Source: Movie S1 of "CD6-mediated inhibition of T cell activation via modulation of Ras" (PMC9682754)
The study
The authors express forms of the surface receptor CD6 in Jurkat E6.1 human T cells and ask how it affects signalling on T cell activation. They built MRS2, a single-molecule FRET sensor for the GTPase HRas (Clover donor, HRas, linker, Ras-binding domain of Raf-1, mRuby2 acceptor, HRas C-terminus).

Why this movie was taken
It is a test of the sensor without stimulation. Live E6.1 cells sit on poly-L-lysine at 37 ºC; no antigen-presenting cells are added. Panel a: MRS2, two example cells (#1, #2). Panel b: MRS2-S17N, a mutant that cannot be activated, two examples. Colour is the FRET/Clover ratio (dark blue 0.3 to red/white 0.8; higher means more FRET, read as more active HRas), apparently over the greyscale brightfield image. One image per minute: 5 min, medium added, then 30 min more. No clock or scale bar; the file repeats frames and may loop.

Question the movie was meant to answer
What do the FRET/Clover ratio and its location do over time in unstimulated cells, with the working and inactive sensors?

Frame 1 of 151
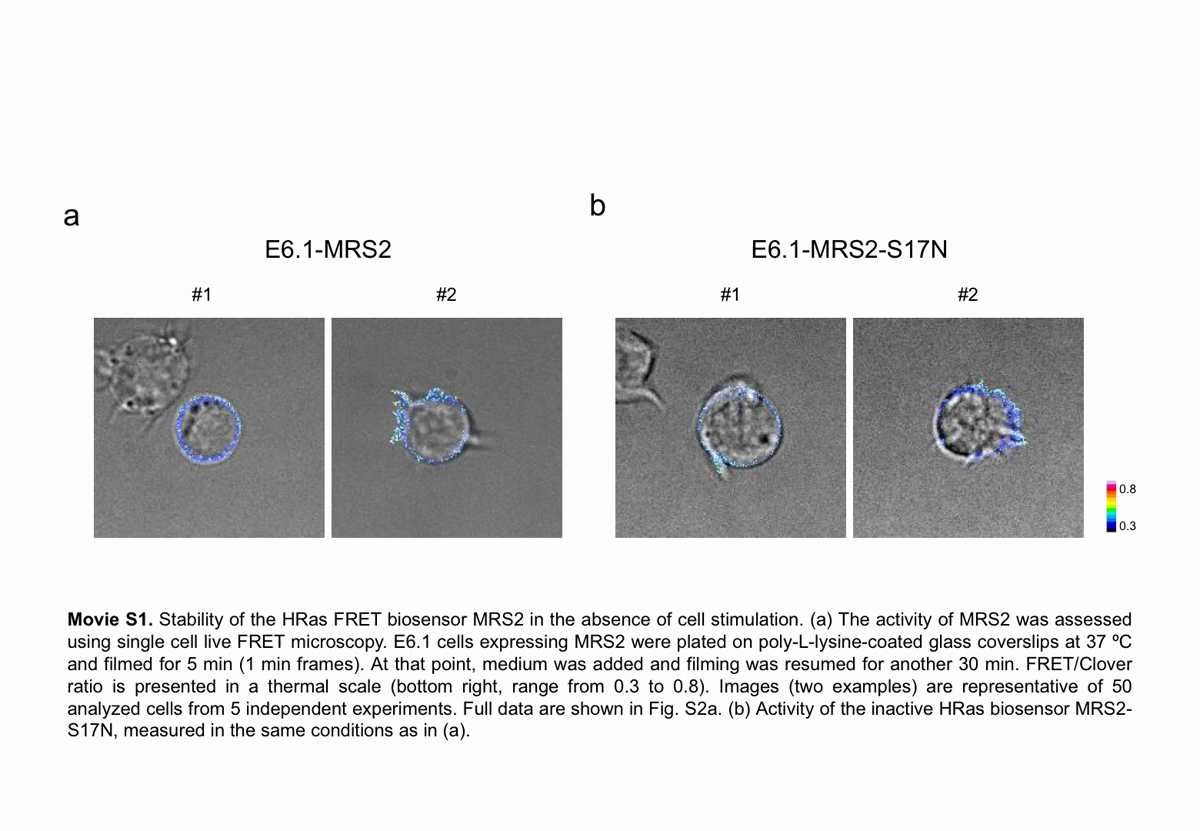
These Jurkat T cells are at rest, with little HRas in the active, GTP-bound state. In T cells generally, antigen receptor engagement recruits the exchange factors RasGRP1 and SOS, which load Ras with GTP so it can bind Raf, while GAPs drive hydrolysis back to GDP. MRS2 folds that step into one molecule: when its HRas binds GTP, the Raf-1 domain should clasp it and bring Clover and mRuby2 closer. S17N HRas cannot adopt that state, so its ratio sets the floor for FRET without activation. With no antigen-presenting cell, the test is whether the sensor stays steady through time and medium addition.

All four cells hold the ratio near the bottom of the scale, and the working sensor is not clearly above the mutant, consistent with low basal HRas-GTP. Both sensors trace the cell edge, as expected from the lipid-anchored HRas C-terminus, though the analysis may also have masked the interior. MRS2 cell #1 is round; MRS2 #2 and S17N #2 extend ruffles on one side, and S17N #1 has a short process. Slightly higher values at these protrusions occur in the mutant too, so they probably reflect weak signal in thin membrane rather than local Ras activation.

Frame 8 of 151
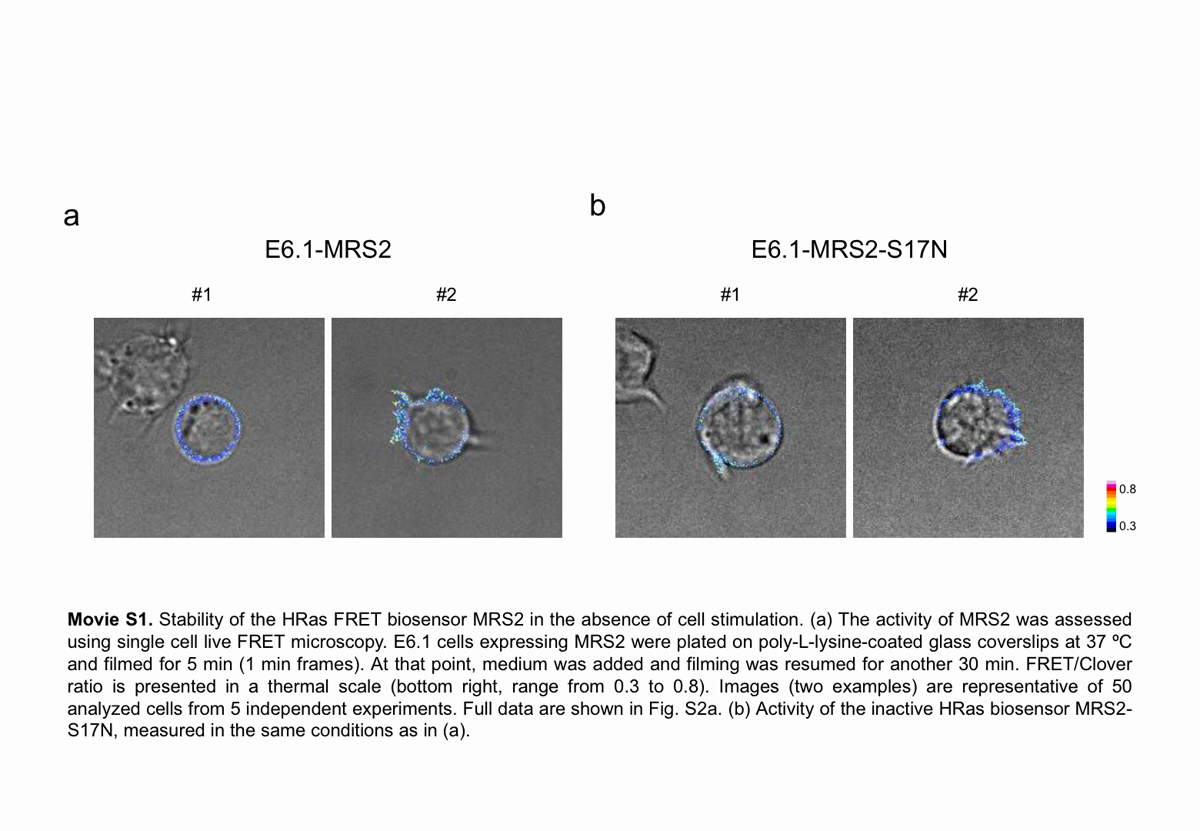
The cells show no visible change: all four keep the same outline and the same low FRET/Clover ratio, with MRS2 still no higher than S17N. The ruffles on MRS2 #2 and S17N #2 hold their exact shape, down to the individual speckles of ratio along them. Actin-driven ruffles in living T cells normally remodel within tens of seconds, so this is most likely the same one-minute time point repeated in the file rather than cells that have stopped moving. The interval therefore adds no real evidence yet that HRas-GTP stays low over time. It still represents the baseline, probably before medium was added.

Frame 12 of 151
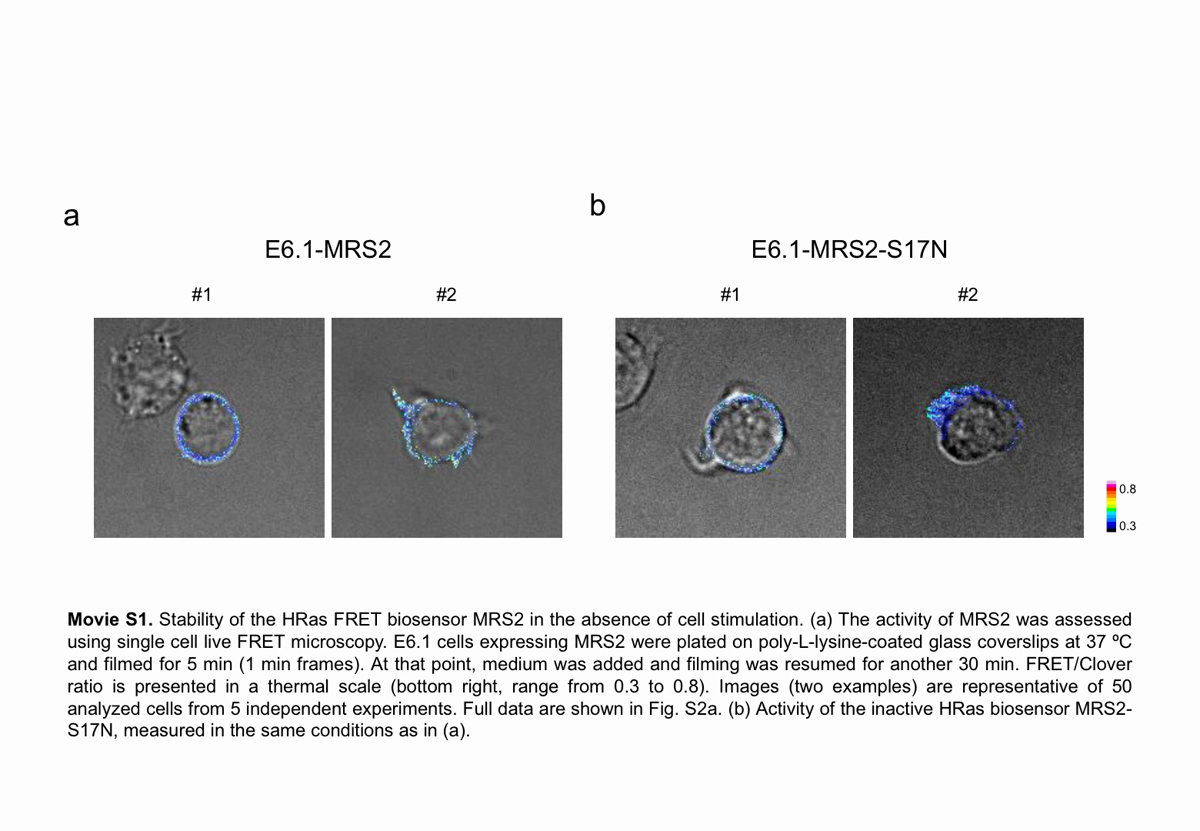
The cells are now actively reshaping their edges, while the sensor gives no clear sign of HRas activation. MRS2 #2 has drawn in its broad ruffle to one tapered projection and put out a small spike on another side. S17N #2 has shifted its main ruffle to nearly the opposite side, and S17N #1 now has a curved process; MRS2 #1 stays round. So at least one new time point has passed, and the cells are alive and motile. In lymphocytes generally, Rac and Arp2/3 actin assembly drives such ruffles, probably here too.

The ratio remains low at the edges in both sensors, with the slightly higher speckles following the protrusions to their new places. S17N #2 does this as well, which strengthens the view that they come from thin membrane with weak signal rather than HRas-GTP. The curved process of S17N #1 now carries almost no ratio signal, so uneven coverage need not mean that HRas is absent.

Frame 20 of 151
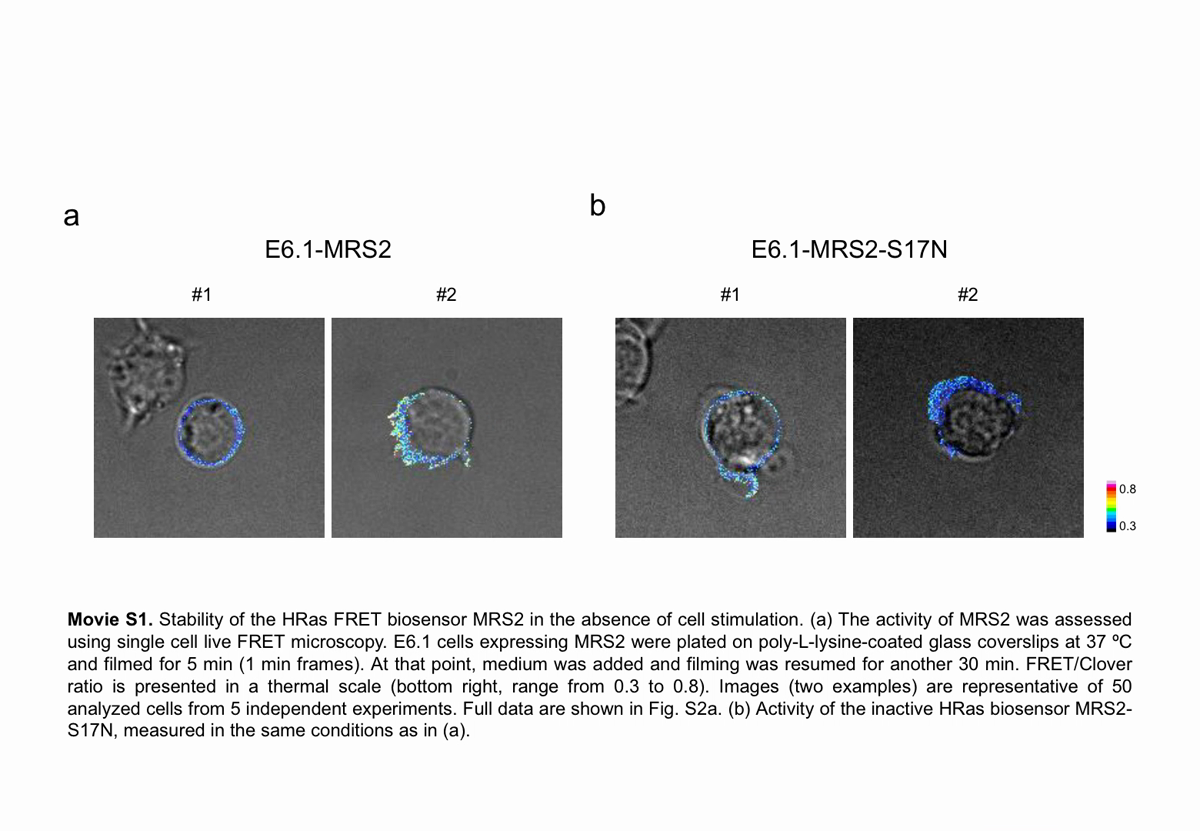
The T cells keep rebuilding their edges without stimulation, while bulk HRas-GTP appears to stay low. MRS2 #2 has swapped its tapered projection for short peaks around the edge, then gathered them into a scalloped ruffle along one side, leaving the opposite edge smooth. S17N #2 broadens its ruffle into a sheet on the same side, so Ras activation through this sensor is clearly not needed for ruffling, though the cell's own Ras is still present. MRS2 #1 stays round and low.

The outer margin of the MRS2 #2 ruffle now reaches mid-scale ratios (about 0.5 on average), above the low sheet of S17N #2 (about 0.42). A small local pool of HRas-GTP is possible, since Ras and PI3K reinforce actin assembly in other motile cells. A new hooked process on S17N #1 also carries raised speckles, but only to about 0.45, so the mutant matches the direction and not the size of the rise. Thin membrane with weak signal, or movement between the Clover and FRET exposures, could still supply the rest; this frame does not decide. The hook is well covered by sensor, supporting the view that the earlier blank process did not mean HRas was absent.

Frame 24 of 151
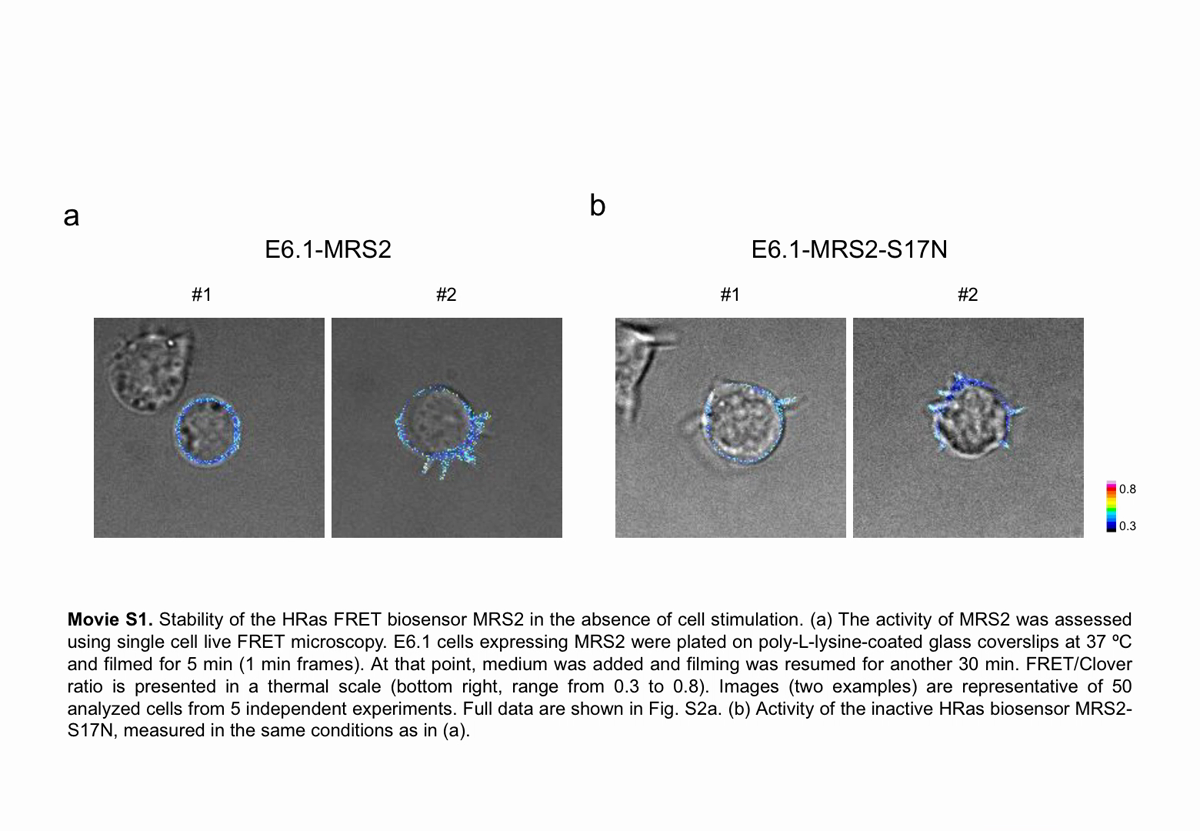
The cells rebuild their protrusions around new sites while HRas-GTP still appears low. MRS2 #2 has dismantled its scalloped ruffle and raised spikes and ruffles on roughly the opposite side. S17N #1 has replaced its hooked process with a thin one elsewhere, and S17N #2 has broken its broad sheet into short spikes. Where the sheet withdrew, some spikes may be retraction fibres stuck to poly-L-lysine; others are probably new actin bundles. With no antigen-presenting cell to fix an axis, protrusion sites wander. MRS2 #1 stays round and low.

The mid-scale ratios of MRS2 #2 vanished with its ruffle, and its new spikes reach only slightly raised values. The S17N #2 spikes do likewise, above the low remaining sheet, so the ratio tracks thin protrusions even when HRas cannot be activated. This weakens the case for a local HRas-GTP pool, though a brief one in the earlier ruffle cannot be excluded.

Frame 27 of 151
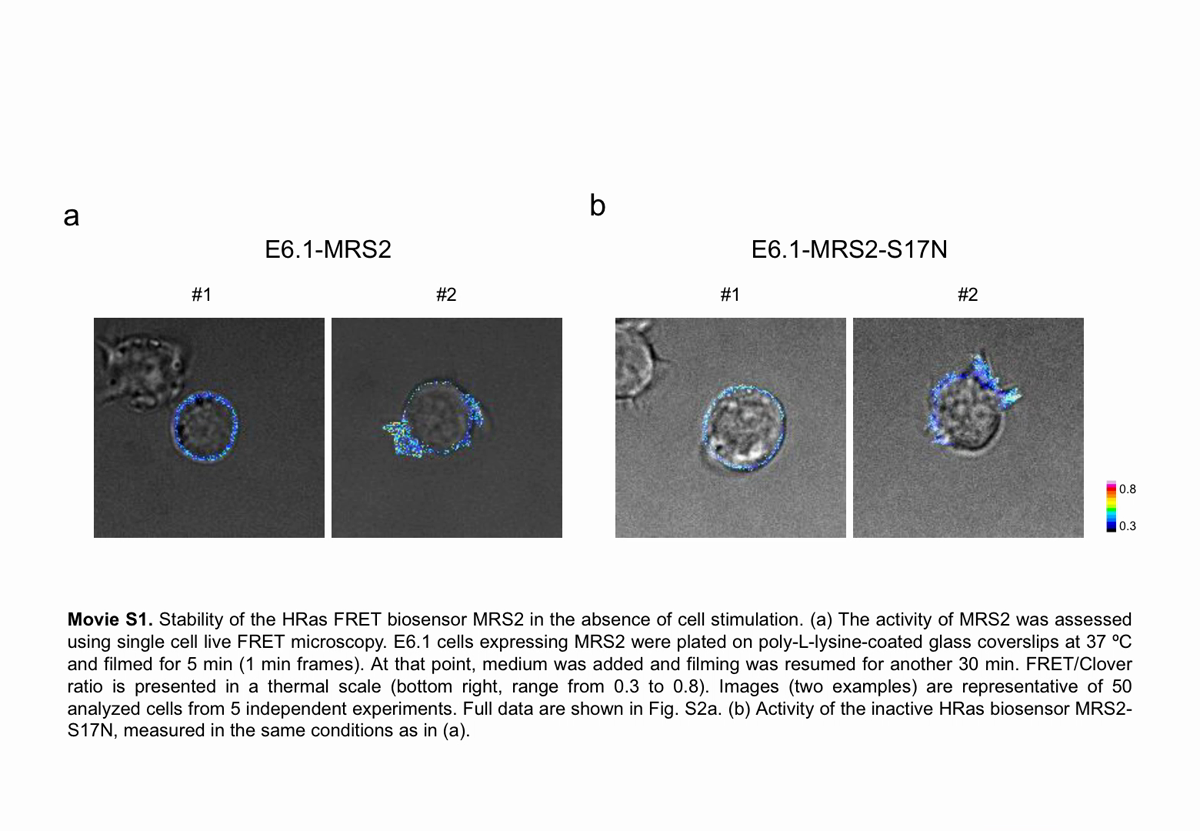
The T cells have probably just passed through medium addition, and neither sensor shows a rise in HRas-GTP across the cell. This is the sixth distinct one-minute image, so the five-minute baseline should lie behind it, and the unlabelled neighbour of MRS2 #1 has changed shape more than in the earlier minutes, as expected if filming paused. The cell-average ratio moves by no more than about 0.01 in any of the four cells, and MRS2 #1 stays round and low, so any mechanical or fluid disturbance did not visibly activate its Ras.

MRS2 #2 has lost its spikes and built a compact ruffle on another flank, leaving a smaller one behind; S17N #2 gathers its spikes into two pointed protrusions, while S17N #1 withdraws its process and becomes smooth. Mid-scale ratios return in the new MRS2 #2 ruffle, so they recur with ruffling. High and low values lie intermixed there, and an S17N #2 tip is also raised, which favours noise in thin, moving membrane. Still, the MRS2 #2 ruffle looks somewhat higher, so a little local HRas-GTP remains possible.

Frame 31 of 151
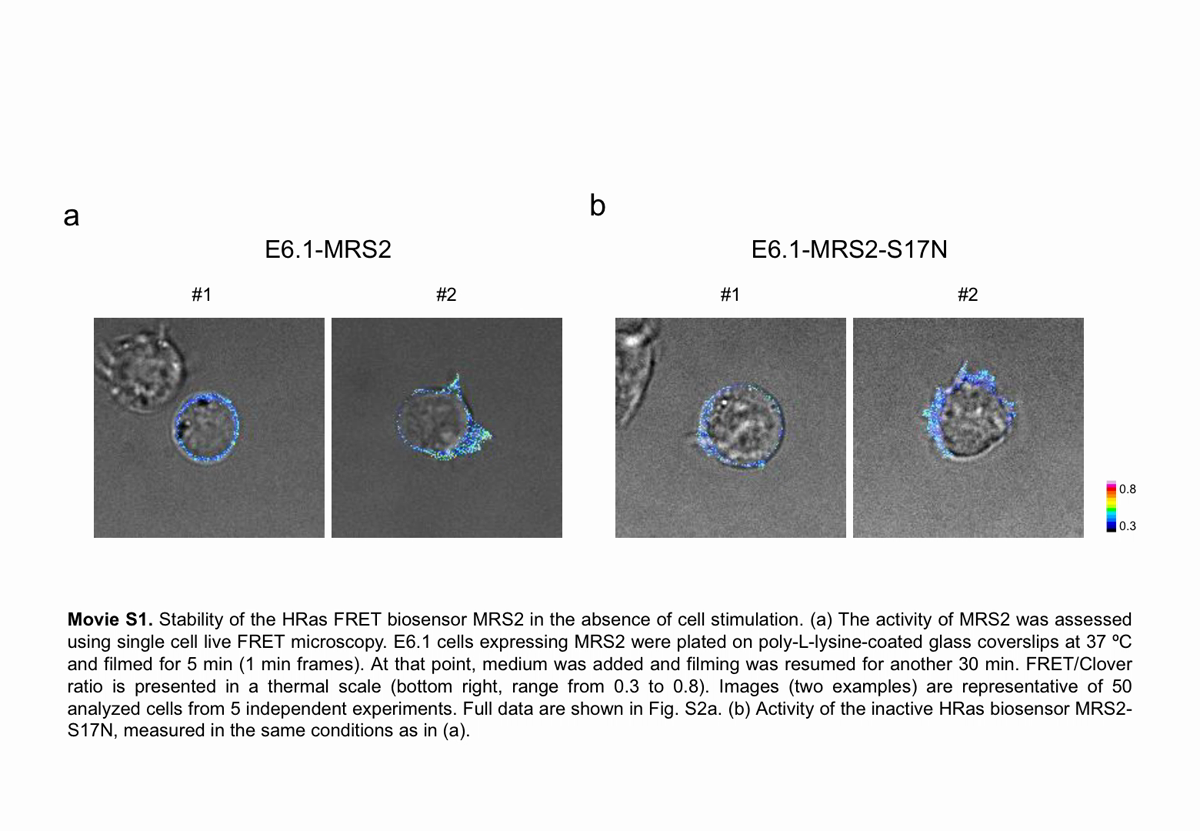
The T cells keep relocating their protrusions, and neither sensor reports a sustained rise in HRas-GTP after the probable medium addition. MRS2 #2 has withdrawn its compact ruffle completely, leaving a smooth, thinly covered edge, while a broad pointed ruffle and a separate spike now stand on the other side, where only a small ruffle was before. S17N #2 has spread its two points into a jagged, multi-peaked margin, and S17N #1 has put out a small process again. Actin assembly probably starts at one site as it collapses at another.

The raised speckles of MRS2 #2, up to about mid-scale, moved to the new ruffle and disappeared from the abandoned flank. S17N #2 again shows raised speckles along its outer tips, though fewer, so thin membrane remains the simpler explanation. MRS2 #1 stays round and low.

One minute on, the average ratio of each cell lies within about 0.03 of its last image before the pause, so added medium has produced no common step in the two sensors.

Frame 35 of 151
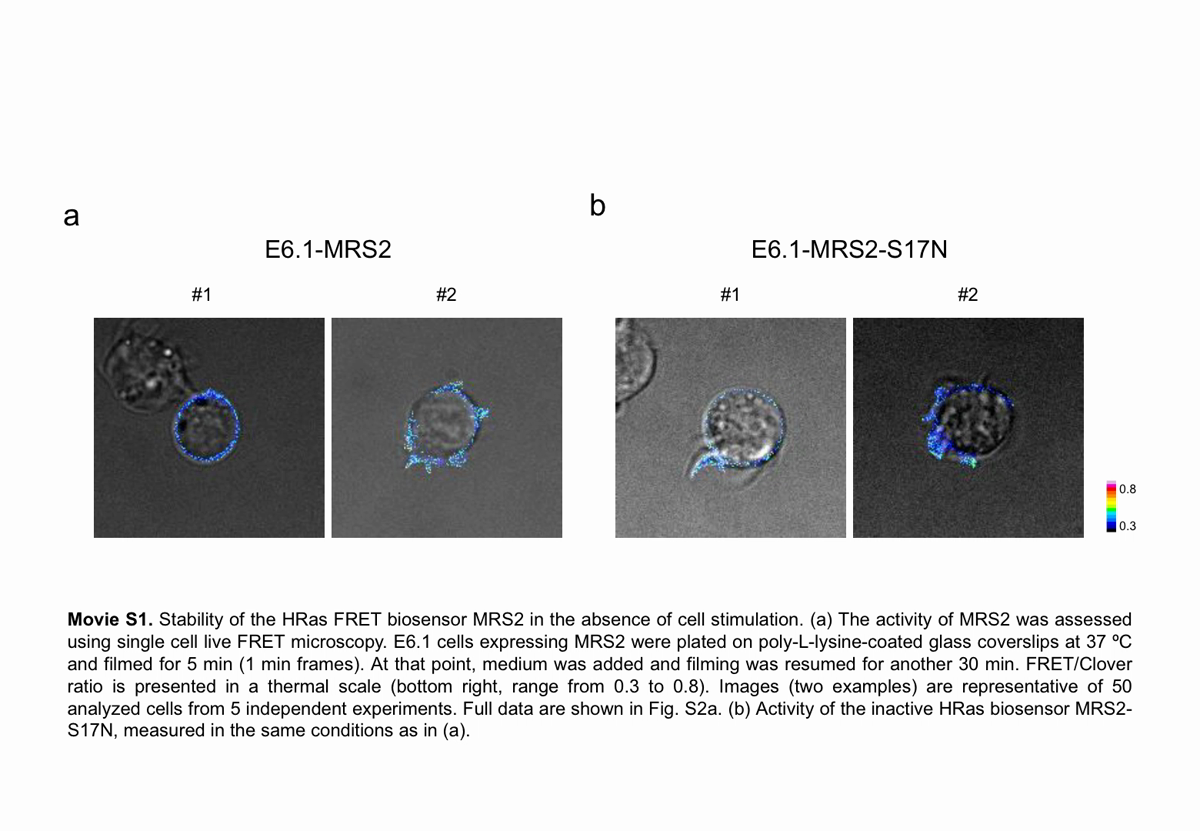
The T cells again dismantle and rebuild their protrusions, with no general rise in HRas-GTP. MRS2 #2 has replaced its broad pointed ruffle with short tufts scattered around most of its edge. S17N #2 has gathered its jagged margin into separate clumps, mostly on one flank, and S17N #1 now has a long curved process beside a thin sheet that carries almost no ratio signal. Probably several small actin assembly sites compete, with none stabilised by a receptor contact.

One S17N #2 tip now reaches about mid-scale while the rest of that cell stays low. An HRas that cannot be activated can therefore give isolated values like those in MRS2 #2 ruffles, which weakens the case for local HRas-GTP there, although the mutant does so at one tip rather than along a whole margin. MRS2 #1 raises a small bump but stays low (about 0.41) all round, even though a process from its neighbour now appears to reach or touch it.

